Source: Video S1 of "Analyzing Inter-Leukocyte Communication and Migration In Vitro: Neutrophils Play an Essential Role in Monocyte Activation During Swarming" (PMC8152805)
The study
The authors put human leukocytes on glass slides patterned with clusters of Staphylococcus aureus bioparticles, a model of an inflammation site, and follow how different leukocyte types move and communicate.

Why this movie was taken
It shows mixed human peripheral blood leukocytes (red blood cells lysed, no LTB4 added) on the fibronectin-coated array. Single panel, fluorescence. Yellow: bioparticle target (AlexaFluor 594), at the top left corner. Cyan: nuclei (Hoechst). Red: cytoplasm (CellTracker Green, recoloured). Track lines: green for cells classed as myeloid, purple for lymphoid; classing uses the cytoplasm-to-nucleus stain intensity ratio. Myeloid cells have multilobed or kidney-shaped nuclei; lymphoid cells have large round nuclei and little cytoplasm. 37°C, 5% CO2. Printed clock 0:00:00 to 2:00:58 (h:min:s); scale bar 30 µm.

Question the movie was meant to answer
How do the leukocytes move and distribute relative to the bioparticle target over time, and do the two classes of cells behave alike or differently?

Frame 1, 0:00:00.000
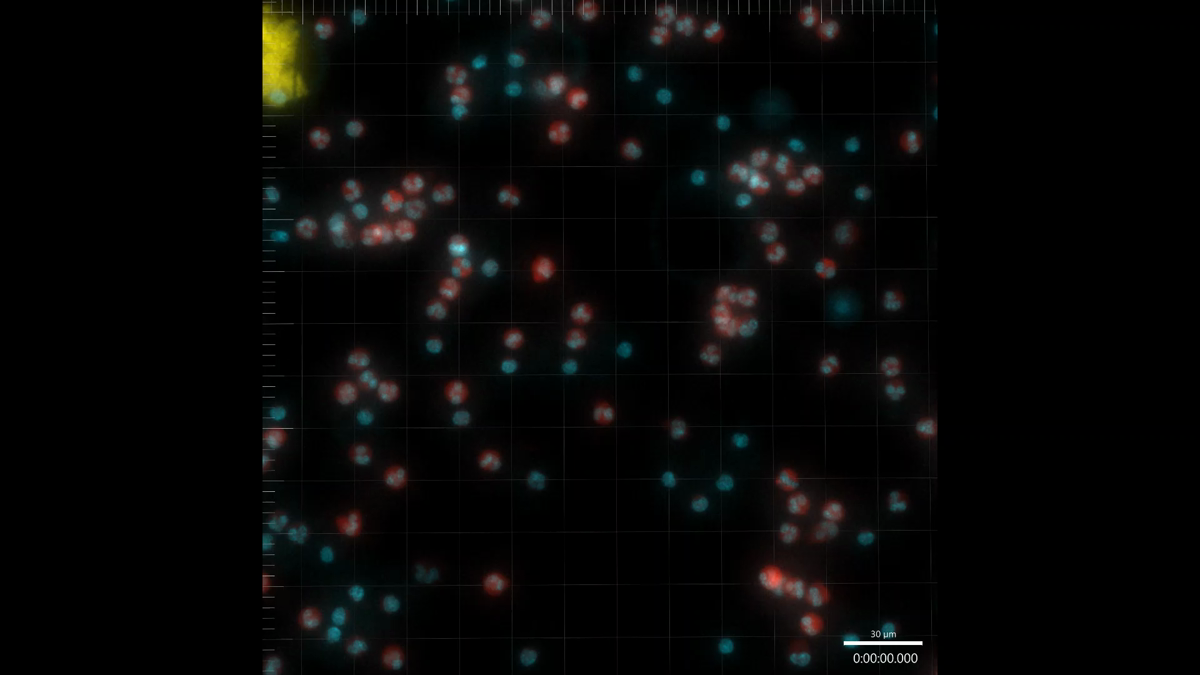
Human blood leukocytes have just settled on fibronectin beside a fixed cluster of *S. aureus* bioparticles, a stand-in for an infected site. Most myeloid cells here are probably neutrophils: Hoechst shows several nuclear lobes inside a broad rim of CellTracker-stained cytoplasm. The lymphoid cells have compact round nuclei and almost no visible cytoplasm.

In other work, neutrophils that meet such particles engage them through pattern-recognition receptors, and through Fc and complement receptors if the particles are opsonised. They then release LTB4 and chemokines such as CXCL8, which recruit more neutrophils in a relay called swarming. Integrins grip fibronectin while actin drives the leading edge. Lymphocytes generally lack this phagocytic response and follow other chemokines. With no LTB4 added, any directed recruitment must come from the particles or from signals the cells make themselves.

At time zero, the system looks unstimulated. Nearly all cells are round, without a clear front or tail, and both classes are scattered across the field. Myeloid cells form several loose groups, but these lie away from the target, so they probably reflect settling or cell-cell adhesion. One nucleus overlaps the target's edge, but its class is unclear and there is no accumulation there yet.

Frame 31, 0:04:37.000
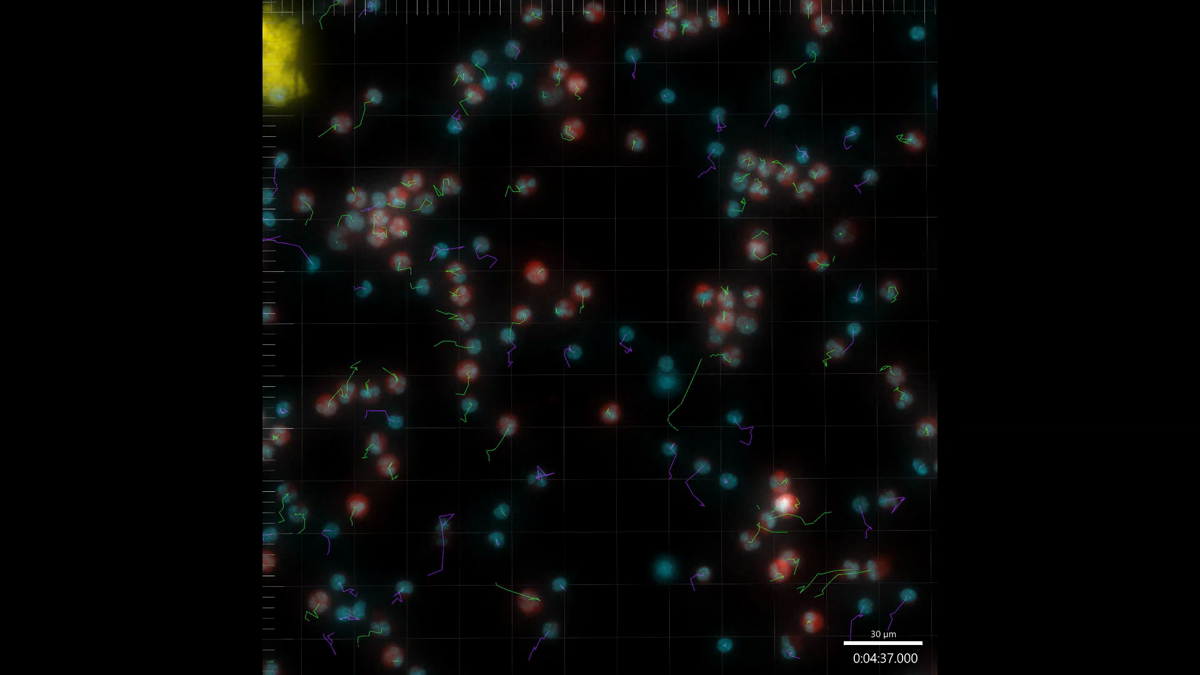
Over these first minutes the leukocytes have begun to move, but they have not begun to swarm. Cells of both classes leave short, kinked tracks, mostly a cell diameter or two, and nearly all stay round. One myeloid cell covers roughly 30 µm, and its track ends beside a myeloid group rather than the bioparticles. The myeloid cells nearest the target pass sideways or leave, so it gains no cluster; the nucleus on its edge stays put and is now tracked as lymphoid.

Many displacements in both classes share one direction, while some neighbours and the target hardly shift. Loosely attached cells are therefore probably being carried partly by fluid currents, alongside some integrin- and actin-driven crawling on fibronectin. Defocused nuclei show that cells are still sinking onto the glass, so new arrivals are not evidence of recruitment. Probably few cells have yet engaged the bioparticles, leaving too little relay signal to guide the others.

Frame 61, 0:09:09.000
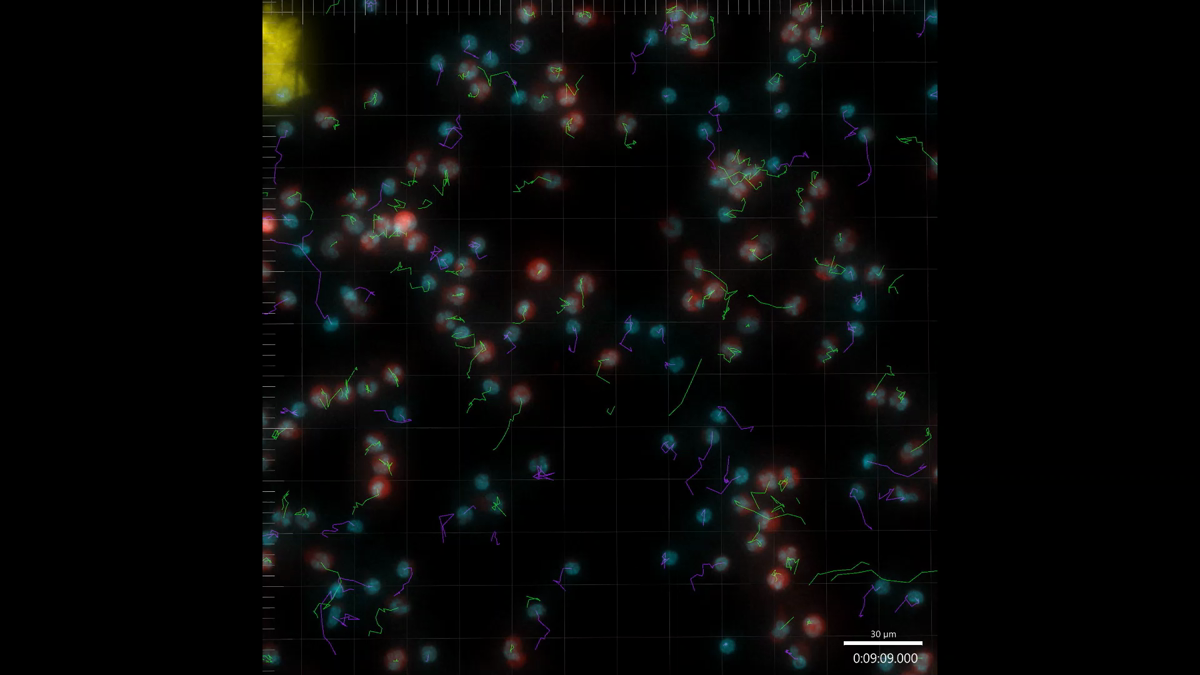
The leukocytes are still exploring rather than swarming. Of the two myeloid cells near the target, one shifts only about 5 µm toward it and the other stays put, while the nearest lymphoid cell moves roughly 10 µm the same way. The longest myeloid moves, 20–27 µm, point both ways: several far cells end nearer the target, while others go farther off or leave view.

The myeloid groups rearrange locally. One group nearly 200 µm from the target draws into a tight clump within under a minute, while its neighbour at a similar distance loosens: one member crawls some 25 µm out of it, about 20 µm nearer the target, and another slides away. Such changes probably reflect transient adhesion, perhaps through β2 integrins, though a short-range signal such as self-made LTB4 could also pull cells together. With departures in opposite directions, none of this shows attraction to the bioparticles.

Neighbours now move in opposing directions, including two lymphoid cells near the target's side, so drift alone explains less than I suggested earlier, and individual crawling probably contributes more. Cells remain mostly round, suggesting weak polarity, and neither class shows a clear target bias.

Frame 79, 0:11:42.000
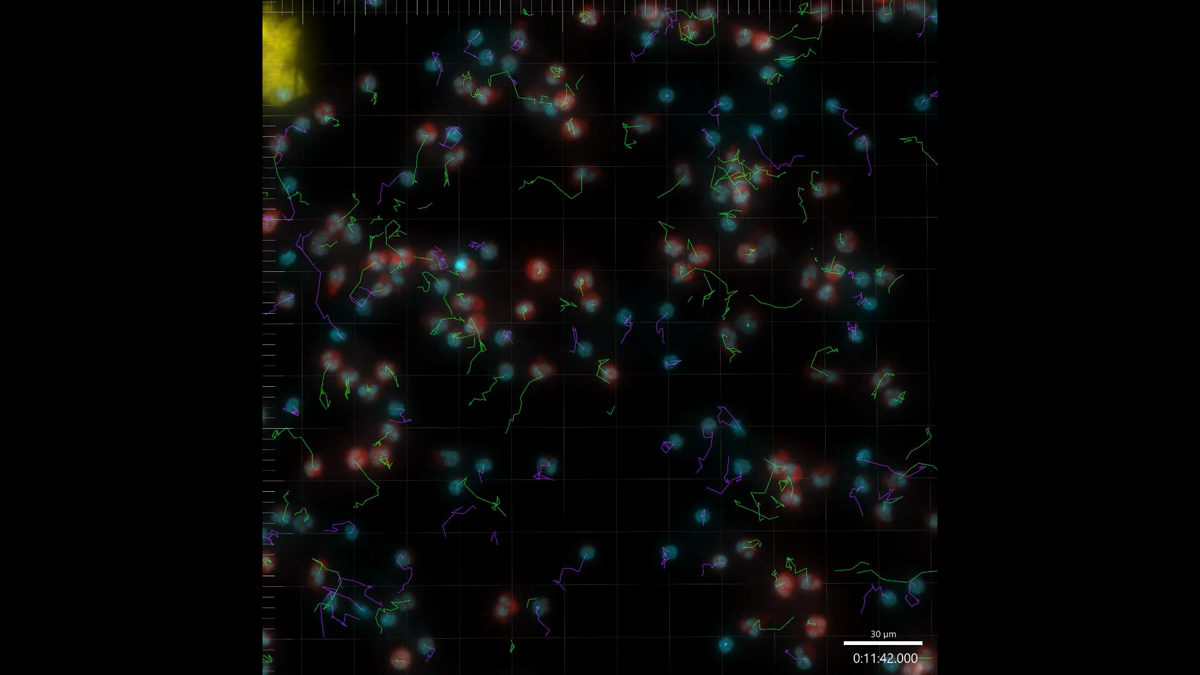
Some myeloid cells are now polarising and crawling, which suggests that actin-driven protrusion is gaining over the weak, round-cell wandering of the earlier minutes. As the nearest large myeloid group, about 60 µm from the target, loosens, several members briefly stretch and string out away from the bioparticles. Elsewhere, two myeloid cells push CellTracker-stained cytoplasm ahead of their nuclei, probably a leading edge gripping fibronectin through integrins, though neither heads for the target.

Another myeloid cell moves about 20 µm toward the target, the clearest such approach so far, but a lymphoid cell behind it also moves about 14 µm that way. Chemotaxis, chance and residual flow all remain possible. The myeloid cell closest to the target hardly moves, and nothing accumulates on the bioparticles, so an amplifying relay is not evident.

One Hoechst-stained nucleus beside a myeloid cell becomes unusually bright and compact; chromatin condensation in a dying cell is possible, but so is overlap or a change in focus.

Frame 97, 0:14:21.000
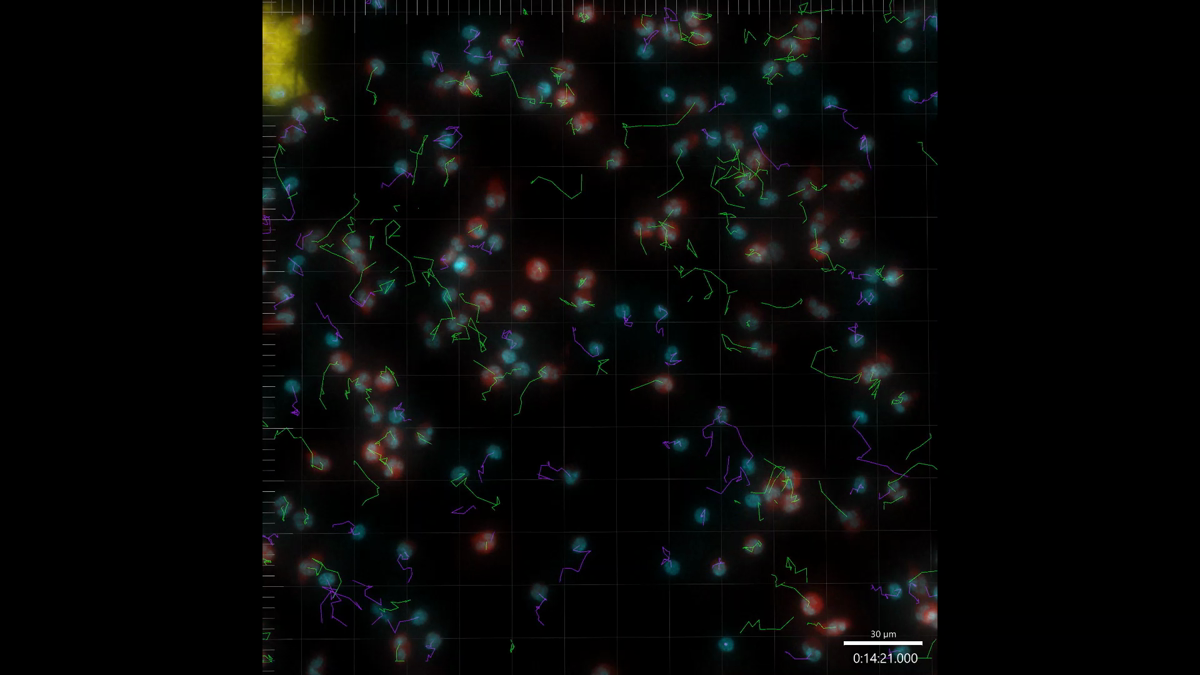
Myeloid cells are beginning to arrive at the bioparticles, though too few to call a swarm. One myeloid cell now touches the target's upper edge, but its approach was not seen. A second, which had hardly moved, closes to the lower corner with a lymphoid neighbour alongside, and the myeloid cell that approached earlier now stands just behind them, within a cell diameter or so of the edge. A fourth, stretched and coming from the loosening group's side, gains roughly 11 µm; its elongated shape makes active crawling likelier than flow for it.

Polarity is spreading without a shared direction. One myeloid cell leaves the large loosening group at about 12 µm/min, cytoplasm ahead of its nucleus, a speed typical of crawling neutrophils, but on a path that barely changes its distance to the target. Others, mostly farther out, travel 10–20 µm away. Lymphoid cells stay round and mostly make short shifts. Probably any particle-derived signal is still weak or local.

The bright nucleus dimmed and recovered within about a minute, so focus or overlap, rather than condensation alone, must contribute.

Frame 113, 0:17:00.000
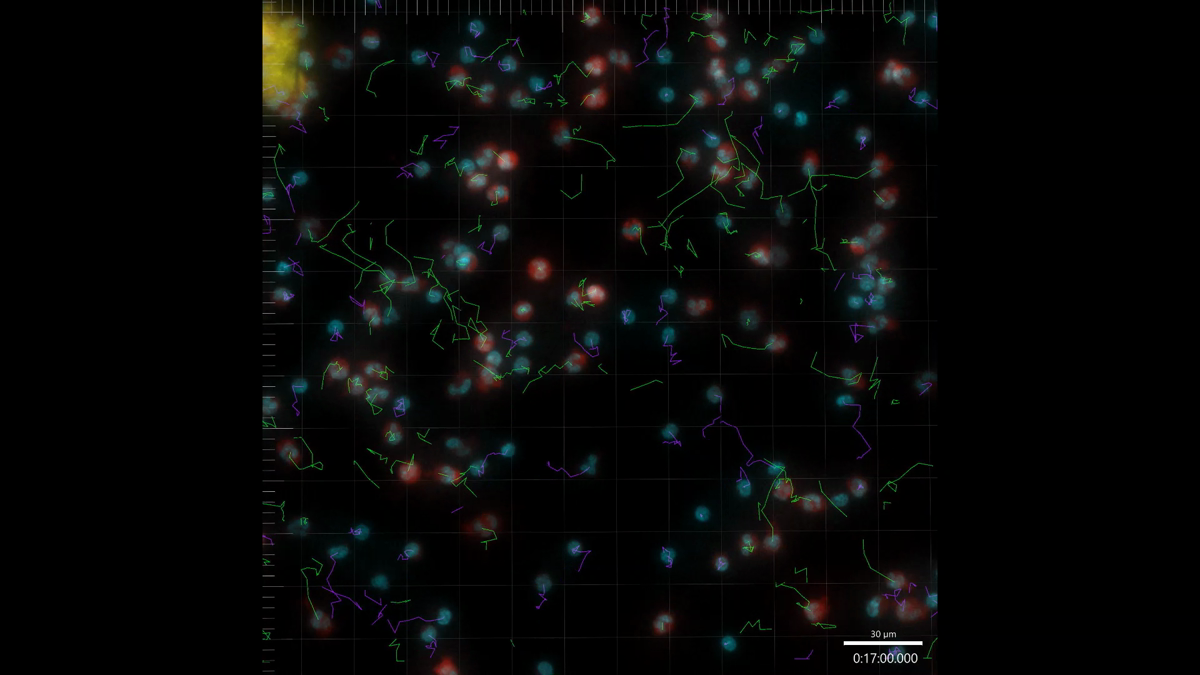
Recruitment to the bioparticles is becoming visible, with probably four or more leukocytes now lining the target's edge, several of them tracked as myeloid, against two or three at its border before. A stretched myeloid cell that stood some 30 µm away apparently crawled in directly at nearly 20 µm/min, though crowding there makes identity uncertain. The next one out holds its CellTracker-stained cytoplasm on the target side of its lobed nucleus, as a polarised cell would. Early arrivals may be releasing LTB4 or chemokines, but particle-derived signals or capture of wandering cells could also explain this.

Any guidance is still short-range. Only myeloid cells within about 110 µm of the target move inward on average, at about 1 µm/min; those beyond about 190 µm drift outward at 1.6 µm/min while lymphoid cells beside them do not, so these far cells are crawling rather than being carried. They may be following each other or another particle cluster of the array, out of view. Members of the large loosening group regroup about 25 µm off, barely nearer the particles, favouring local cell-cell attraction or adhesion.

Lymphoid cells remain round. One beside the target may have slipped onto its edge, but others shift only slightly or away, so the classes are starting to diverge.

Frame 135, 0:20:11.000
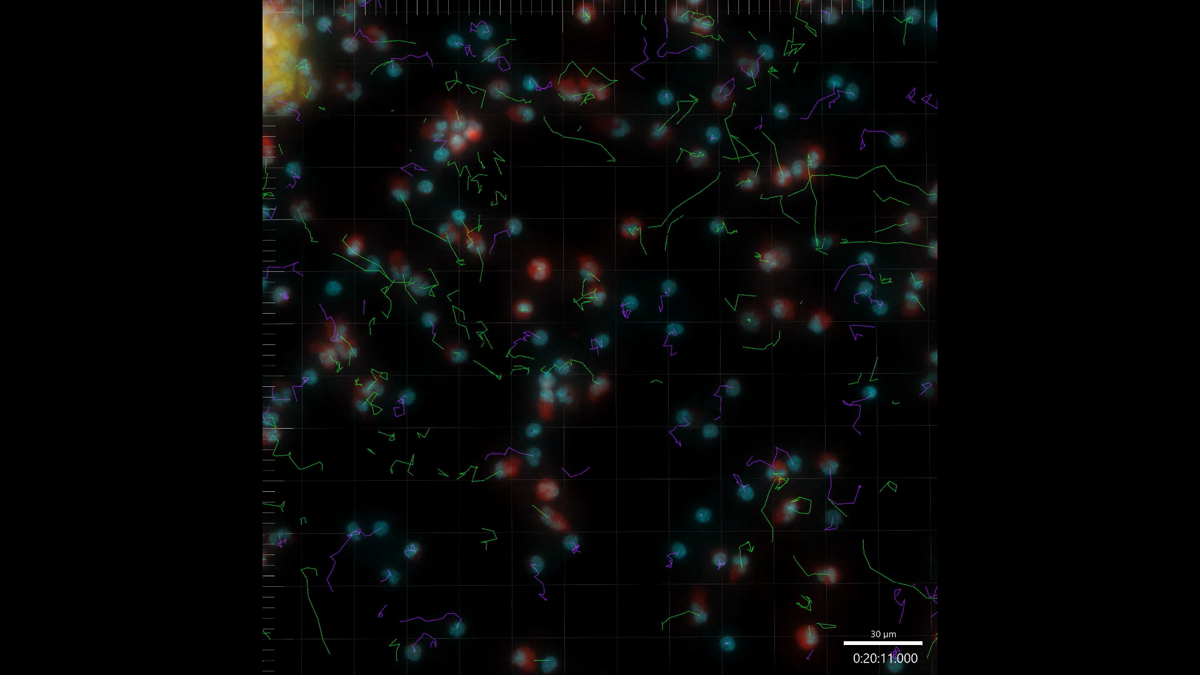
Myeloid cells are becoming more motile, and those near the bioparticles now move toward them, averaging about 3 µm/min inward within about 110 µm. The regrouped cluster on the target side of the field holds its place, then in just over a minute shifts about 20 µm targetward together and tightens, with lobed nuclei packed side by side. A myeloid cell nearby crawls a similar way, nearly straight, at about 9 µm/min. More Hoechst and CellTracker signal now overlaps the target, consistent with cells climbing onto it, perhaps to phagocytose, and releasing more LTB4.

Farther out, guidance is absent or reversed. In mid-field myeloid cells show no net direction, and beyond about 190 µm they move away at about 3 µm/min, several by some 30–35 µm. Lymphoid cells there shift the same way at only about 1 µm/min, so weak flow may add to it but does not account for it; mutual signals or another particle cluster out of view could. Two round myeloid cells between these zones stay fixed, again arguing against uniform flow and for uneven activation.

Lymphoid cells remain round, but two near the target also shift about 10 µm its way, so the class difference is weaker there than I suggested; chance, local flow or jostling could explain it.

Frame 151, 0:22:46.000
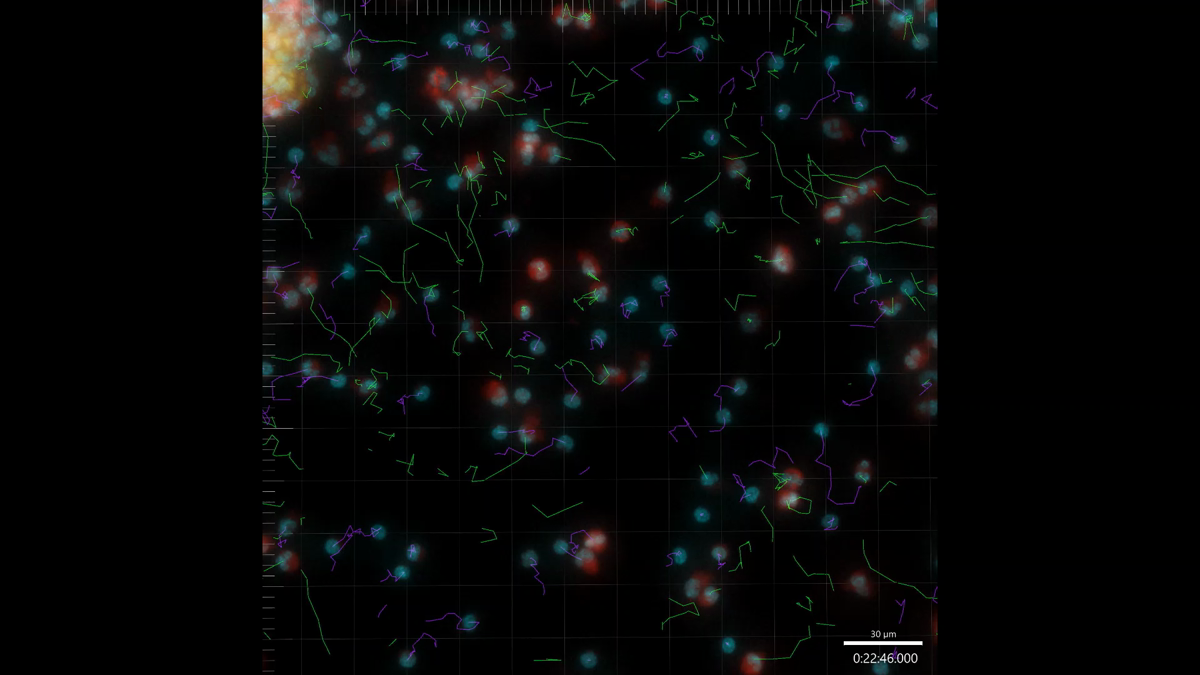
The bioparticles are now gathering a real myeloid cluster, and recruitment reaches cells well beyond the edge. CellTracker-stained cytoplasm and packed Hoechst-stained nuclei spread over much of the target, most markedly in the last half minute or so. Some probably arrived from out of view, and a focus shift could exaggerate the gain.

On the side we can see, several myeloid cells crawl targetward in a loose stream. One apparently closes nearly 40 µm at about 15 µm/min, and others follow similar paths behind. Within about 110 µm, myeloid cells now average nearly 7 µm/min inward, the fastest approach so far, and the inward bias is just starting in mid-field. This persistence favours chemotaxis over chance. Self-made LTB4 relayed from cells on the particles is a likely cause, but the movie does not show it directly.

The tight cluster does not sustain its earlier targetward shift: it stretches into a chain and re-clumps at about the same distance. Beyond 190 µm myeloid cells still move outward, one group by some 30 µm, and the two fixed round cells do not respond. Most lymphoid cells stay round and shift under 10 µm, so the class difference is widening. One exception is a round, cytoplasm-poor cell at the cluster's rim, which comes loose and ends nearly 30 µm nearer; myeloid cells streaming past may have pushed it.

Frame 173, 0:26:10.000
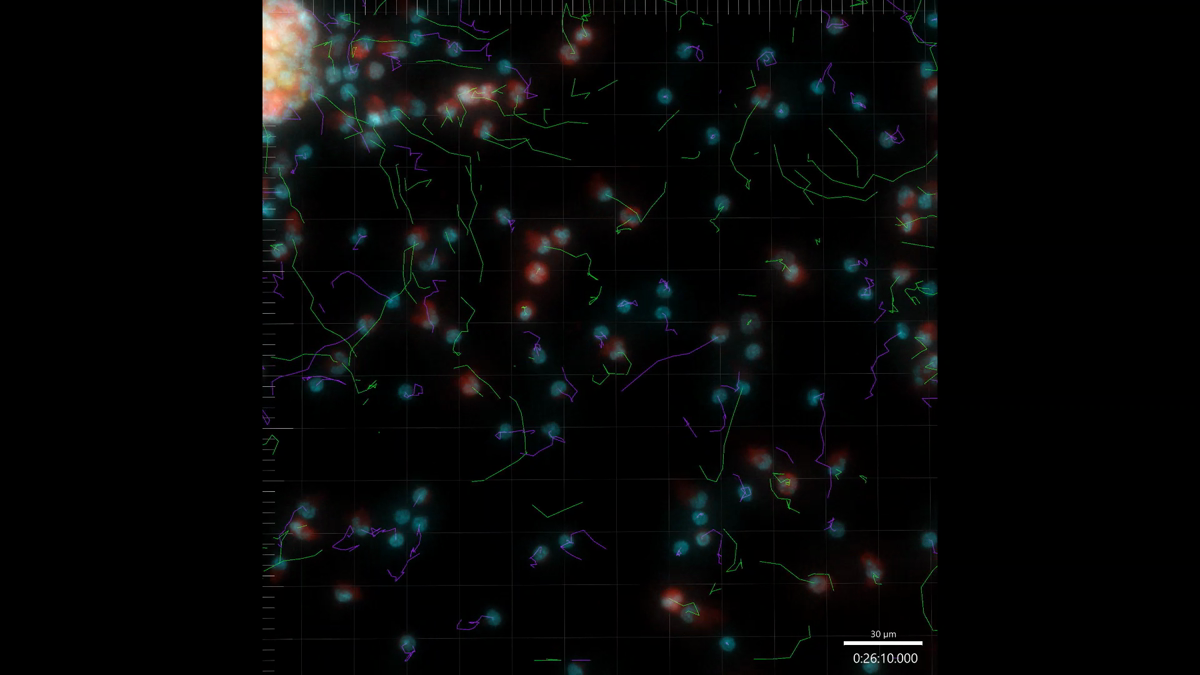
The myeloid response is now becoming a swarm. Several myeloid cells that stood just outside the target have closed onto its edge, and CellTracker-stained cytoplasm overlays more of the bioparticles. Behind them a second wave strings out between the target and the tight cluster; one member covers nearly 40 µm at roughly 12 µm/min.

Guidance also reaches farther than the short range I suggested earlier. Two myeloid cells, about 150 µm out at the start, crawl some 30–40 µm targetward, and mid-field myeloid cells as a whole now move inward at about 2.6 µm/min, a few minutes after the nearer ones did. A delay that grows with distance, with arrivals continuing, fits LTB4 relay, in which recruited neutrophils make more attractant, though the movie cannot identify the signal.

The response remains uneven: the tight cluster holds its distance, the two round myeloid cells stay fixed, and myeloid cells beyond 190 µm still move outward, one group by nearly 40 µm. Most lymphoid cells shift less than 10 µm. One cell on a lymphoid track travels over 30 µm away, but it carries more CellTracker signal than the round lymphoid cells and may be a misclassed myeloid cell, so the classes still differ in both motility and direction.

